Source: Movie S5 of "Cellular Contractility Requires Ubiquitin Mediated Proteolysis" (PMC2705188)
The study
The authors use time-lapse microscopy of cultured cells, with drugs, mutant proteins and mutant cell lines, to examine how microtubules, the RhoA pathway and protein degradation relate to cell contractility.

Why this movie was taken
They wanted to arrest cells in mitosis without a microtubule drug, so that the spindle could form normally first. Mouse NIH3T3 fibroblasts stably expressing mCherry-α-tubulin (microtubules) were transiently transfected with Cyclin B1-DM-GFP, a destruction-box mutant that is not degraded. Three panels: transmitted light on the left (labelled DIC, called phase in the caption), α-tubulin in the centre, Cyclin B1-DM-GFP on the right. Two clips run in sequence. Clip A has no added drug stated. Clip B starts 20 h after mitotic entry; nocodazole, an inhibitor of microtubule polymerisation, is added 8.5 h later (labelled 28.5 h). A clock in minutes is printed on at least some frames. Arrows and arrowheads were added by the authors. No scale bar is given.

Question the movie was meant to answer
In a cell held in mitosis this way, is there any relation between the microtubules and the shape or movement of the cell, and does nocodazole alter either?

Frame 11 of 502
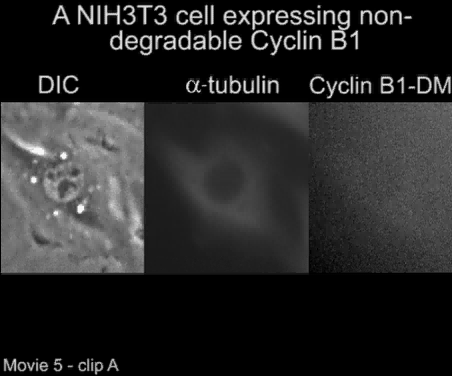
This fibroblast is still in interphase, spread flat among its neighbours with its nucleus intact. The nucleus has a sharp boundary and several dense bodies, most likely nucleoli, which would normally disassemble as mitosis begins. The mCherry-α-tubulin fills the cytoplasm, extends into tapering processes and is excluded from the nucleus, so the nuclear envelope is still a barrier. No paired asters or spindle can be seen, though the signal is too diffuse to resolve single microtubules. Cyclin B1-DM-GFP is barely above background, so the cell has probably accumulated little of it so far.

In normal cells, cyclin B1 activates Cdk1, which drives rounding, envelope breakdown and spindle assembly. Once the chromosomes are attached, APC/C targets cyclin B1 for destruction, Cdk1 activity falls, and the cell divides and respreads. Without a working destruction box, the mutant cyclin should keep Cdk1 active and hold the cell in mitosis after a normal spindle has formed.

The experiment asks whether microtubules then influence the actomyosin cortex, whose contraction depends on RhoA. In other cells, depolymerising microtubules releases the RhoA activator GEF-H1 and raises contractility. The later nocodazole addition tests whether losing microtubules changes this arrested cell's shape or movement.

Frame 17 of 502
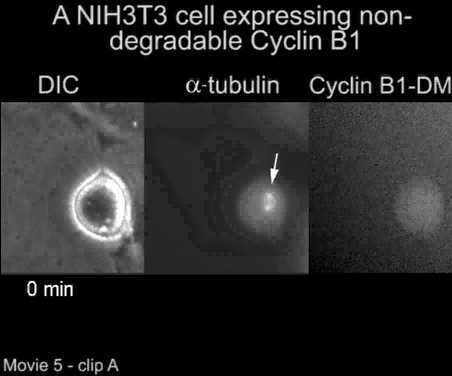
The fibroblast has entered mitosis: it has pulled in its spread margins, rounded up and built a spindle, and the clock starts here at 0 min. Retraction came first and was abrupt. Within 4 min the flat cell drew into a teardrop, still held by a thin strand and a basal attachment, while tubulin was still largely excluded from the nucleus. The exclusion then faded, the nuclear outline disappeared, and tubulin gathered into the compact bright structure marked by the arrow, probably an early spindle. This order fits Cdk1 loosening adhesions and RhoA-driven cortical tension rising before envelope breakdown, as in other cells, although neither is measured here.

Cyclin B1-DM-GFP appears as the cell retracts. About 4 min before the clock starts it is brightest in a compact central patch, smaller than the cell body and close to the nuclear region, and at 0 min it spreads across the whole cell. This is probably nuclear accumulation followed by release at envelope breakdown; in other cells cyclin B1 moves into the nucleus in prophase and commits them to mitosis (PMC13434721). Cell thickening also brightens both reporters, so the earlier faint signal may partly have reflected a thin cell. The spindle formed without a microtubule drug, as intended; arrest itself is not yet shown.

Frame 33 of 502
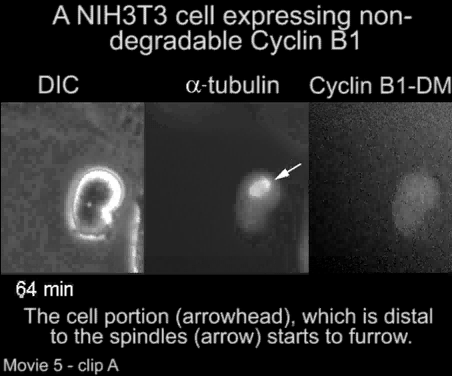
The mitotic fibroblast has broken its symmetry: the spindle lies toward one end, and the cortex is indenting beyond it. The cell completed rounding by 12 min while tubulin concentrated into a larger, brighter spindle. That spindle was already off-centre by 20 min, before the cell clearly elongated from about 32 min. By 64 min one flank has folded inward, the start of what the authors call furrowing.

Cytokinesis is an unlikely explanation, since no spindle separation is visible and Cyclin B1-DM-GFP persists. In other cells, high Cdk1 activity restrains the Ect2–RhoA pathway that builds the anaphase furrow. One possibility is that microtubules dampen RhoA-driven contraction nearby, leaving the spindle-poor cortex freer to contract; signals from chromosomes near the cortex could act similarly. But the indentation forms where the cell had touched a neighbouring process or attachment, so local pulling or adhesion could also explain it. Repeated contractions away from the spindle would favour a spindle-linked cause.

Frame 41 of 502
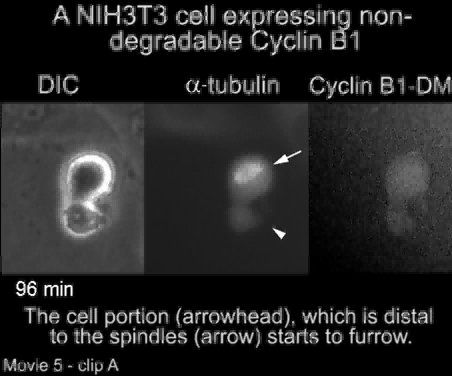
The distal, spindle-poor part of the cell is now contracting strongly, and the indentation has become a deep constriction. Little changed until about 68 min. Small blebs then appeared around the indented flank at 76 min and grew into larger protrusions by 84–92 min, as the furrow cut inward mainly from that side. By 96 min a neck separates a rounded, spindle-bearing lobe from a smaller lobe with only dim, diffuse tubulin.

Blebs usually mean that actomyosin tension has raised pressure enough to push membrane off a weakened cortex, so contraction within this cell now looks likelier than simple pulling by a neighbour, although adhesion could still bias the site. The constriction passes beside the spindle rather than between separating half-spindles, and Cyclin B1-DM-GFP remains in both lobes, which argues against ordinary cytokinesis. The pattern fits spindle microtubules or chromosomes locally restraining RhoA, but one episode shows only a spatial association. The distal lobe's dimness may partly reflect its thinness.

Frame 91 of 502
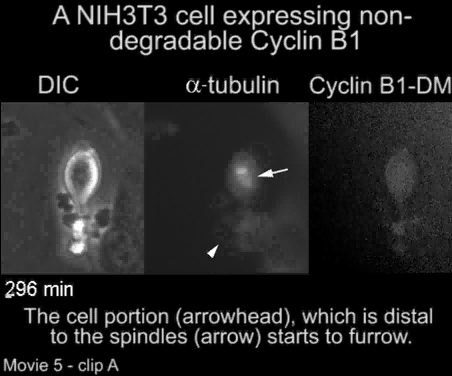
The cell remains in mitosis while its spindle-poor end contracts again and again without completing a division. More than three hours after the neck formed, tubulin still marks a compact spindle and Cyclin B1-DM-GFP persists, so the arrest is now well supported. The distal part split into unequal lobes by 128 min, folded by 164 min, constricted again by 196 min and flattened by 228 min, while the spindle-bearing lobe stayed mostly smooth. This repetition strengthens the link between contraction and distance from the spindle.

The spindle first sat against the far cap, then extended toward the neck by 228 min. By 264 min the smooth body had lengthened and the spindle lay near its contractile end. Microtubules could be calming nearby cortex, but cytoplasm squeezed back from the distal end could equally have moved the spindle.

By 296 min the body is a shorter teardrop, and the distal part is broken into small blebs or fragments. Local damage or shedding is possible; the intact spindle argues against whole-cell death.

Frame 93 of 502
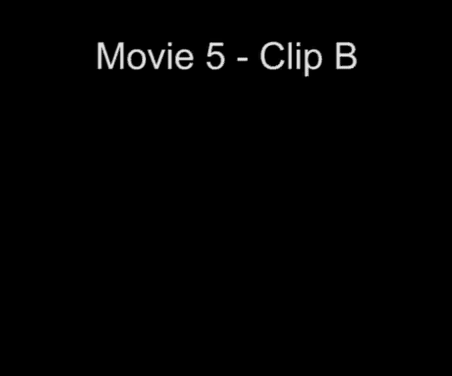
No cell is visible here, because the movie is moving from clip A to clip B, so nothing can be said about how the arrest or the contractions continued. Clip A leaves the fibroblast at 296 min still in mitosis, its spindle in the smooth body and its distal end fragmented. That record shows a spatial association but never removes the microtubules.

Clip B picks up 20 h after mitotic entry, and whether it follows the same cell is not stated. Its useful comparison is within one cell before and after nocodazole. If microtubules locally restrain RhoA, losing them should let contraction spread to the previously quiet cortex or lose its fixed direction. If chromosomes or adhesion set the pattern, the polarity should largely survive. So long an arrest could itself alter the spindle or weaken the cell, which makes the 8.5 h before the drug an essential baseline.

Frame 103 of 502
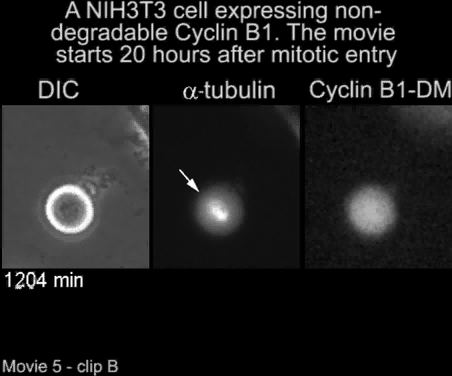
This fibroblast is still held in mitosis 20 h after entry, but its cortex is now smooth and evenly round, with no furrow, lobe or bleb at 1204 min. Cyclin B1-DM-GFP fills the cell, and α-tubulin marks a short, bar-like spindle (arrow) with no sign of anaphase separation. Persistent Cdk1 activity is the likely reason the cell has neither divided nor respread.

The spindle lies close to the cell centre, unlike the off-centre spindle of clip A. If microtubules or chromosomes restrain nearby contraction, a central spindle could calm the whole cortex and leave uniform tension to keep the cell spherical. A single time point cannot test that: the cell may be between contractions, or its contractility may have weakened during the long arrest.

The granular material beside the cell shows no clear tubulin or cyclin signal and could be retraction remnants or shed fragments. Whether contractions resume, and where the spindle then lies, will set the pre-nocodazole baseline.

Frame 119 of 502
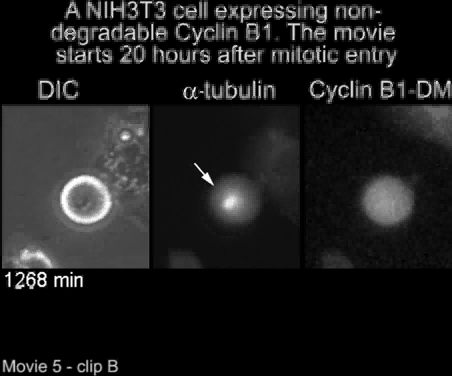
The arrested fibroblast stays quiet for the whole 64 min: its cortex remains round and smooth, with no furrow or bleb, so 1204 min was not just a brief pause between contractions of the kind seen in clip A. Cyclin B1-DM-GFP persists and the spindle never separates, consistent with continued Cdk1 activity.

The spindle stays near the cell centre but is not fixed. Its bar shortens to a compact spot by about 1224 min, then reappears tilted the other way by 1256–1268 min. It is probably turning, partly out of the focal plane, although remodelling could look similar. Central microtubules or chromosomes could be calming the whole cortex, but reduced contractility after 20 h of arrest fits equally well.

A flat, granular neighbour spreads up to the cell by about 1248–1256 min, and the round cell then shifts toward it by about a third of its diameter. Weak anchorage and tugging through a contact or retraction fibre could explain this without any cortical contraction of its own.

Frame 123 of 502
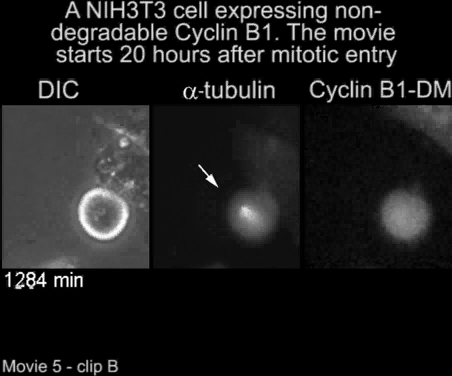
The arrested fibroblast is still moving without contracting into lobes. By 1284 min it has shifted by roughly another half diameter along the granular edge of its neighbour, and its cortex stays free of furrows and blebs. The neighbour's granules and another nearby cell also shift, so part of this movement may be field drift. From about 1280 min the flank facing the neighbour flattens slightly. Pressing or tugging at that contact is the simplest explanation; the onset of a local contraction is possible, but the change is too slight to call one.

The spindle stays compact until about 1276 min, then reappears as a bar by 1284 min, tilted nearly at right angles to its direction at 1268 min. This supports turning or tipping within the cell, perhaps because few astral microtubules anchor it firmly. It now sits slightly off-centre, away from the flattened flank, but so small an offset cannot separate restraint by microtubules from deformation by contact. Persistent Cyclin B1-DM-GFP and an unseparated spindle fit continued arrest.

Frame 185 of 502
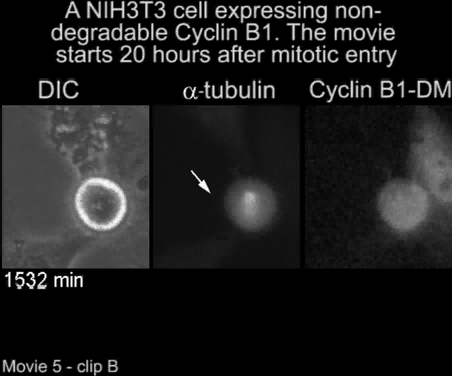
The arrested fibroblast keeps a round, unlobed cortex from 1284 to 1532 min, with no furrow or bleb in the times sampled. Its flattened flank is round again by 1324 min, so it was not the start of a contraction. The cell shifts about half a diameter away from the granular neighbour and then back, while flat cells move around and up to it; passive carriage by these contacts is the likeliest cause.

The spindle keeps reorienting: a tilted bar is compact by 1408 min, then broader and less sharp from 1448 min, and turned again by 1532 min. Tipping out of focus or loosening of its microtubules could explain this. It never strays far, staying within about a quarter of the cell radius of the centre throughout, whereas in clip A it lay about half to two-thirds of a radius away before furrowing. A quiet cortex with a near-central spindle is therefore what local restraint by microtubules or chromosomes would predict, but low contractility after a long arrest would look the same. This interval cannot test what a strongly off-centre spindle does. Cyclin B1-DM-GFP persists and the spindle has not separated, so arrest holds about 3 h before nocodazole.

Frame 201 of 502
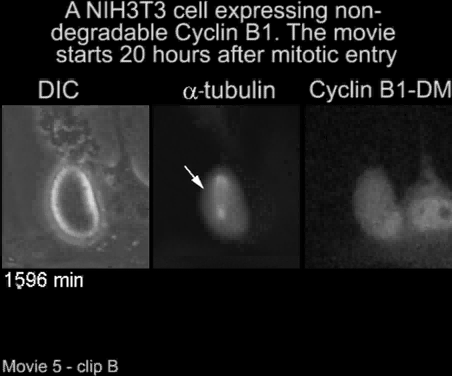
The arrested fibroblast breaks its long quiet phase and elongates along its spindle. It stays nearly round until about 1552 min, then becomes egg-shaped by 1576 min, narrowing toward the granular neighbour, and is a long, smooth oval by 1596 min. Its weaker phase halo and dimmer fluorescence suggest that it is also thinning.

Tubulin stretches from a compact mass into a long bar that reaches the narrow end. By 1596 min it has two foci, probably spindle poles, which makes earlier tipping out of focus likelier than microtubule loss. The spindle may have swung into view and aligned with the lengthening cell, or truly elongated; persistent Cyclin B1-DM-GFP does not exclude some anaphase-like pole separation, but no division furrow forms.

Cortical tension could be driving the shape change, as before furrowing in clip A. However, the taper begins at the spindle-bearing end beside a neighbour, so pulling through an attachment is equally plausible. The spindle-poor end remains broad and shows no clear contraction.

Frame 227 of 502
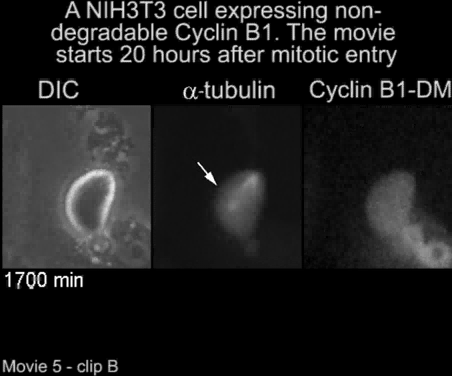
The arrested fibroblast is becoming polarised again, now with its narrow end away from the spindle, much as in clip A. The long oval shortens by 1632 min, so that elongation did not lead to division. The flank facing a flat, cyclin-expressing neighbour then straightens into a D shape by 1648 min and bows slightly inward by 1700 min. The spindle-poor end already draws out into a point by about 1652 min, and by 1692–1700 min it carries a small round protrusion with faint tubulin, probably a bleb or small lobe.

The spindle swings to an oblique position by about 1632 min, only some 20 min before the taper, and one pole then sits near the broad, smooth cap. It has not lengthened steadily, which weakens the idea of anaphase-like separation. Local restraint of RhoA near the spindle would fit this order, and a bleb would suggest local cortical tension. But the flank flattens against the neighbour in the same short period, so pressing or pulling there could set both the spindle angle and the taper. The cell's shape therefore still varies before nocodazole.

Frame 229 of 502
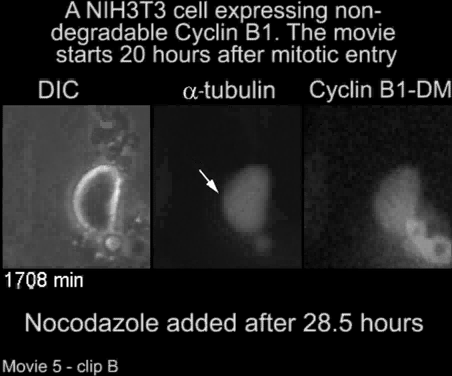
Nocodazole has dissolved the spindle within minutes. At 1704 min, when the label appears, the oblique spindle still reaches the smooth cap; by 1708 min α-tubulin fills the cell evenly, with no bar or poles. Spindle microtubules constantly exchange subunits, so when nocodazole binds free tubulin and blocks regrowth, they quickly empty into the soluble pool. A focus shift is a less likely cause, because the cell's outline remains clear while the internal pattern is lost. Cyclin B1-DM-GFP persists, so the arrest probably continues without a spindle.

The cortex has barely responded. The cell keeps its D shape and small tubulin-containing protrusion, now rounder and more distinct, so an intact spindle is not needed to hold this shape over a few minutes. The cell's small displacement accompanies a shift of its surroundings and is not evidence of movement. If lost microtubules release GEF-H1 and activate RhoA, contraction should follow, perhaps reaching the formerly spindle-bearing cap. The uneven shape before the drug means that only a clear, sustained change would count.

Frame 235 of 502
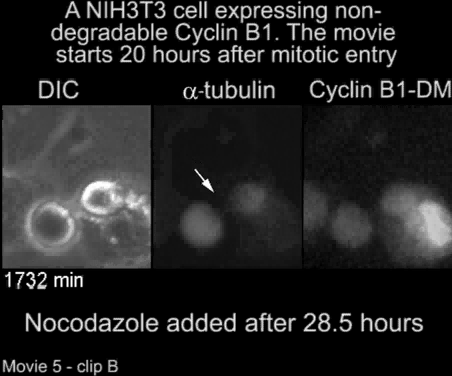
Within about 12 minutes of nocodazole addition, the arrested cell contracts violently and pushes about half of its contents into a new, smooth lobe. Its D shape holds until 1712 min; by 1716 min a sphere containing both tubulin and Cyclin B1-DM-GFP adjoins its convex flank near the tapered end, while the flank facing the neighbour roughens and folds inward. The sphere enlarges until about 1724 min as the original body shrinks and its tubulin signal dims, leaving a small refractile body with granular material trailing along the neighbour.

The tubulin is moved rather than added: the sphere holds about 28% of the total at 1716 min and about half by 1724 min, while body and sphere together keep nearly the same signal as the whole cell at 1712 min. A loose cell carried in would have raised that total, so pressure-driven flow into a giant bleb is much likelier. This is expected if lost microtubules release GEF-H1 and raise RhoA activity, although neither is imaged and medium exchange could also have jolted the cell. With tubulin diffuse, no spindle is needed to power such contraction. No connecting neck is clear, so the lobes may already be nearly pinched apart.

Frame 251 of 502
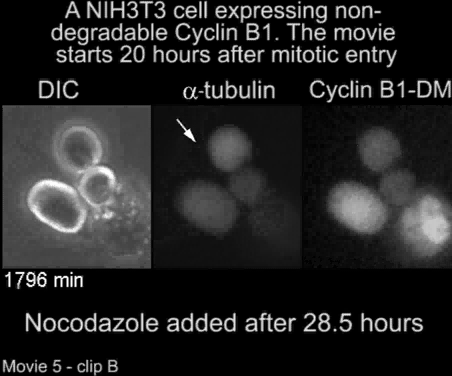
A second cyclin-expressing fibroblast retracts and rounds up, while the two lobes of the arrested cell stay quiet. It reaches the pair as a flat cell by about 1752 min, draws in its margins to become nearly round with a slightly uneven edge by 1784 min, and is a smooth, refractile oval by 1796 min. Its Cyclin B1-DM-GFP is about twice as bright as the arrested cell's, making mitotic entry likely, with no spindle gathering from the diffuse tubulin because nocodazole prevents it. Contraction driven by RhoA after microtubule loss could look similar.

The sphere swings around the small body from its outer flank to above it but barely changes size, and no furrow or bleb appears. The small body becomes rounder and smoother. From about 1784 min the sphere keeps a little over two-thirds of their combined tubulin and the body the rest, so no cytoplasm is passing between them: pressure may be balanced, or the neck closed. Their diffuse cyclin persists. After the first expulsion, losing microtubules has therefore not kept these lobes visibly contracting for about an hour.

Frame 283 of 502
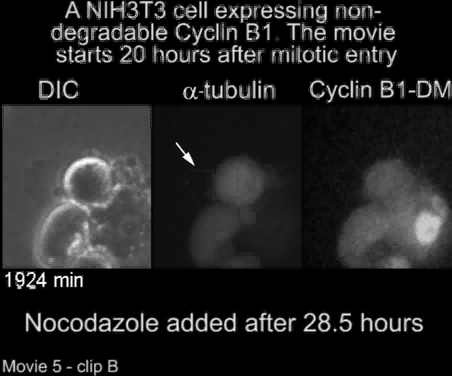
Contraction has become obvious with no spindle present. The sphere stretches from about 1808 min into a long capsule by 1872 min, then snaps back to a round body by 1884 min as the adjoining lobe begins to swell. Between 1904 and 1920 min it loses about three-quarters of its tubulin while the adjoining lobe roughly doubles, with little change in the sum. By 1924 min only one larger, tubulin-containing sphere is clear. Cytoplasm has therefore flowed from one lobe into the other, which means the two were still connected and probably driven by cortical pressure.

The second rounded cell is smooth and nearly spherical at 1816 min, tapers by 1860 min, lengthens by 1880 min, and folds deeply on the flank facing the flat neighbour by 1904 min, with a further lobe beyond the fold at 1924 min. Its tubulin stays diffuse and most of its cyclin persists, though that signal slowly declines, so anaphase-driven cytokinesis is unlikely. A spindle is therefore not needed for strong contraction; GEF-H1–RhoA activation could drive it, but the neighbour may bias where the fold forms.

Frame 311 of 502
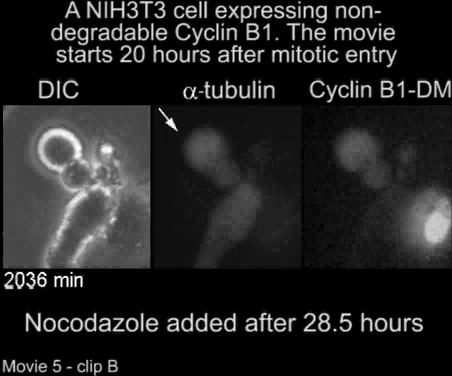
The nocodazole-treated cell now contracts vigorously and reversibly, without a spindle. Its smooth sphere becomes uneven by 1944 min and shrinks by 1960–1980 min as lobes spread along the neighbour. By 2000 min it is a knobbly mass with blebs over much of its surface. A smooth sphere re-emerges by 2016 min and enlarges by 2036 min, still beside a smaller lobe. Both contain diffuse tubulin and Cyclin B1-DM-GFP. Unlike clip A, no smooth region stays consistently protected, as expected if lost microtubules release GEF-H1 and raise RhoA activity everywhere. Dying cells also bleb, but reinflation argues against terminal collapse.

The second cell unfolds from its crescent into a long body by about 2020 min and loses most of its cyclin as it does so. Relative to its tubulin, the signal falls slowly until about 1992 min, then by roughly two-thirds in the next 30 min, and is near background by 2036 min. The arrested cell keeps its own ratio, so bleaching is unlikely, and the retained tubulin argues against leakage. Proteolysis is the likeliest cause, although the mutated destruction box should block the usual route. Its outline can be followed between frames, but crowding leaves a small chance that another cell replaced it.

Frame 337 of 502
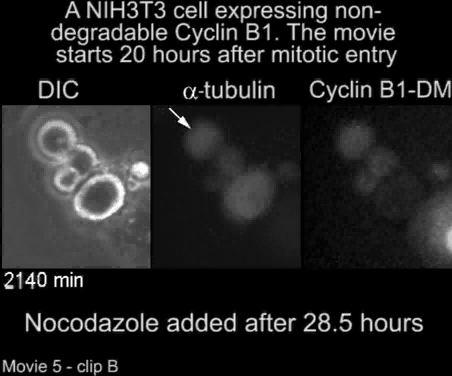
Both rounded cells keep contracting and changing shape without a visible spindle. The arrested cell holds two lobes until 2052 min, folds into an overlapping cluster by 2072 min, and pushes out a side lobe by 2088 min. The lobes overlap again at 2104 min, then settle by 2140 min as one larger sphere and two smaller bodies, all containing cyclin and probably tubulin. Shifting cortical tension probably drives cytoplasm between them, though stable pinching-off of some lobes is possible.

The long second cell beside it shortens by 2052 min, constricts across its middle at 2072–2088 min, and looks two-lobed at 2104 min. It then recovers to a smooth oval by 2140 min, so this was a reversible furrow, not completed cytokinesis. Its Cyclin B1-DM-GFP has drifted down further, to about a tenth of its level relative to tubulin when it first rounded. Contraction therefore outlasts most of the mutant cyclin, and the cell has not flattened out. Endogenous cyclin in a nocodazole-arrested mitosis, or RhoA activation through released GEF-H1, could support this; neither is measured here.

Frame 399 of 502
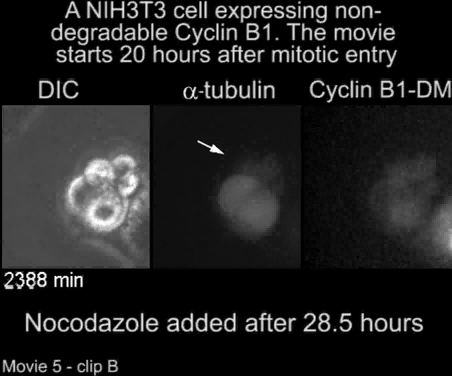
Both rounded cells are still folding and blebbing more than 11 h after nocodazole, and neither shows a visible spindle. The low-cyclin cell breaks its smooth oval outline by 2180 min, when it becomes two-lobed and rough along the flank facing the granular neighbour. By 2264 min a large, smooth, tubulin-poor lobe bulges from a compact, tubulin-rich mass. That lobe is smaller and carries more tubulin signal at 2304–2348 min, and two comparable tubulin-containing lobes overlap at 2388 min. Such redistribution fits cortical pressure moving cytoplasm between lobes, although overlap and focus also alter brightness.

The arrested cell's three bodies stay separate at 2180 min, then collapse into the cluster by 2224 min. Its cyclin marks the upper lobes at 2304–2348 min while the large smooth lobe is nearly cyclin-free, so that lobe probably belongs to the other cell. By 2388 min the cells overlap too closely to assign every lobe. Sustained RhoA activation after microtubule loss fits, but contact or prolonged stress may contribute; returning smooth lobes argue against simple terminal collapse.

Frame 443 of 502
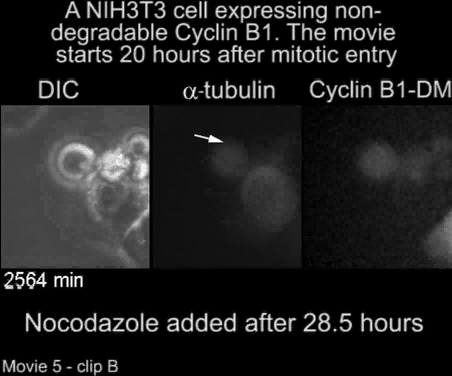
The two cells now diverge: the cyclin-expressing cell stays rounded and contractile, while the low-cyclin cell appears to be flattening. From 2416 min they separate enough to tell apart, so the two tubulin-containing lobes at 2388 min may have belonged to different cells rather than one.

The low-cyclin cell is still a refractile sphere at 2416 min. Its halo weakens from about 2452 min, partly returns at 2488 min and is gone by about 2512 min, so it flattens by stages. It gains a granular margin by 2476 min and is broad and phase-dark by 2536–2564 min, with dimmer, more widely spread tubulin. That tubulin is weaker centrally, and a small dense body appears inside at 2476 and 2536 min, possibly a re-forming nucleus and nucleolus. Mitotic slippage would fit, particularly in a cell that had already lost most of its mutant cyclin and could slowly degrade the normal protein despite nocodazole; swelling during death is an alternative. The delay of about 8 h after the reporter fell means that its loss alone did not end the rounded state.

Retained non-degradable cyclin probably prevents that exit in its neighbour. There, the cyclin-rich sphere enlarges by 2476 min, shrinks and roughens by 2536 min, then is smooth again by 2564 min, while the adjoining lobe becomes a knobbly mass. Contractility therefore persists about 14 h after nocodazole.

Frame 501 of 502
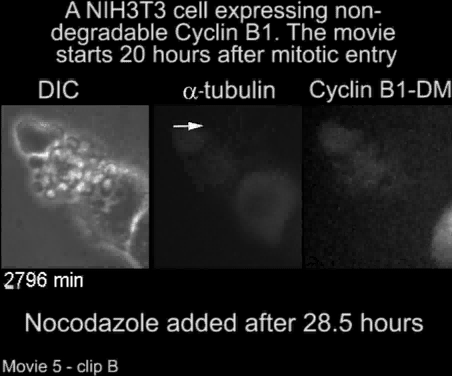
The cyclin-expressing cell suddenly loses its stable shape about 17.5 h after nocodazole and may be breaking down. Its large lobe stays smooth and refractile until 2744 min, while the adjoining lobes keep rearranging. By 2752 min it is stretched and pear-shaped with a weaker halo, and the adjoining lobes break into many small round bodies. It rounds up again with a halo at 2768–2776 min, then by 2796 min is a pale, thin-looking sac beside that mass. Its cyclin and tubulin dim per unit area, but total cyclin changes little, so spreading and thinning explain more than leakage. Apoptosis after prolonged arrest is likely, since in other cells caspases activate ROCK1 and drive such blebbing. The brief re-rounding keeps extreme RhoA-driven contraction open, and the movie ends too soon to decide.

The low-cyclin cell stays flat, with tubulin weaker centrally and a tapering margin by 2796 min. This favours slippage and a re-formed nucleus over dying by swelling.

Overall, contractions persist without a spindle and lose clip A's fixed polarity, consistent with microtubules directing rather than powering them. The late fragmentation is too ambiguous to count as nocodazole-induced contractility.

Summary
Cyclin B1 keeps Cdk1 active during mitosis, and its destruction normally permits exit. In clip A, a flat fibroblast rounded up at about 0 min, probably with cyclin entering the nucleus just before the nuclear outline was lost, and built a spindle. Cyclin B1-DM-GFP persisted and the cell did not divide. From about 64 to 296 min the cell furrowed, blebbed and split into lobes away from its spindle, probably through RhoA-driven actomyosin contraction, while the spindle-bearing part stayed mostly smooth.

In clip B, a cell still arrested at 1204 min stayed round until about 1552 min while its near-central spindle reoriented. It then lengthened, and became D-shaped and tapered by 1700 min. Nocodazole dispersed the spindle by 1708 min. From 1716 min the cell pushed about half of its tubulin into a new lobe, was quiet for about an hour, and from about 1808 min its lobes deformed, emptied and refilled repeatedly. A second cyclin-rich cell rounded up by 1796 min, contracted, lost most of its reporter by 2036 min and flattened by about 2564 min, probably by slipping out of mitosis. By 2796 min the arrested cell had fragmented, possibly dying.

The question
The movie answers partly. With a spindle present, strong contraction occurred away from it (frames 33, 41 and 91), when it lay about half to two-thirds of a radius off-centre. In clip B the cortex stayed quiet while the spindle stayed within about a quarter of a radius of the centre (frames 103–185), and the later taper pointed away from it (frame 227). One elongation, however, narrowed at the spindle-bearing end (frame 201).

Nocodazole removed the spindle with little change over 4–8 min (frames 227–229), but contents were expelled by frame 231–235 and vigorous contraction without consistent polarity followed (frames 283–337). A spindle is therefore not needed for contraction. Microtubules may direct or restrain it, but causation is unproven: shape was already changing before the drug, neighbours touched the cell, crowding blurred some lobes and this clip has no undrugged control. RhoA and chromosomes were not imaged.

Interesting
First, the second cell's supposedly non-degradable cyclin fell about tenfold relative to tubulin between 1800 and 2140 min, most steeply at 1992–2024 min, while the arrested cell's ratio held. Yet it kept contracting and flattened only about 8 h later. Proteolysis by a route that does not need the destruction box is the likeliest explanation. Contraction seems not to need abundant mutant cyclin, whereas lasting arrest may. Confidence is fairly high for the loss, moderate for cell identity and low for its cause. Proteasome inhibition with tracked endogenous cyclin B1 and a nuclear-envelope marker would test it.

Second, the arrested spindle seemed to turn repeatedly while the cortex stayed quiet for nearly six hours (1204–1552 min). Weak astral anchorage could allow turning; a central spindle or low cortical tension could explain the quiet. Confidence is moderate for reorientation and low for its cause. Three-dimensional pole tracking with myosin and dynein imaging would help.

Third, a flat neighbour at 1596 min contains cyclin in what looks like a nucleus with dark nucleoli. Stable cyclin may be tolerated before Cdk1 activation, or the cell may have exited mitosis despite it; in HeLa cells a non-degradable cyclin B1 gave only incomplete arrest (PMC4240608). Confidence is low; a Cdk1 activity sensor with a DNA marker could distinguish these.

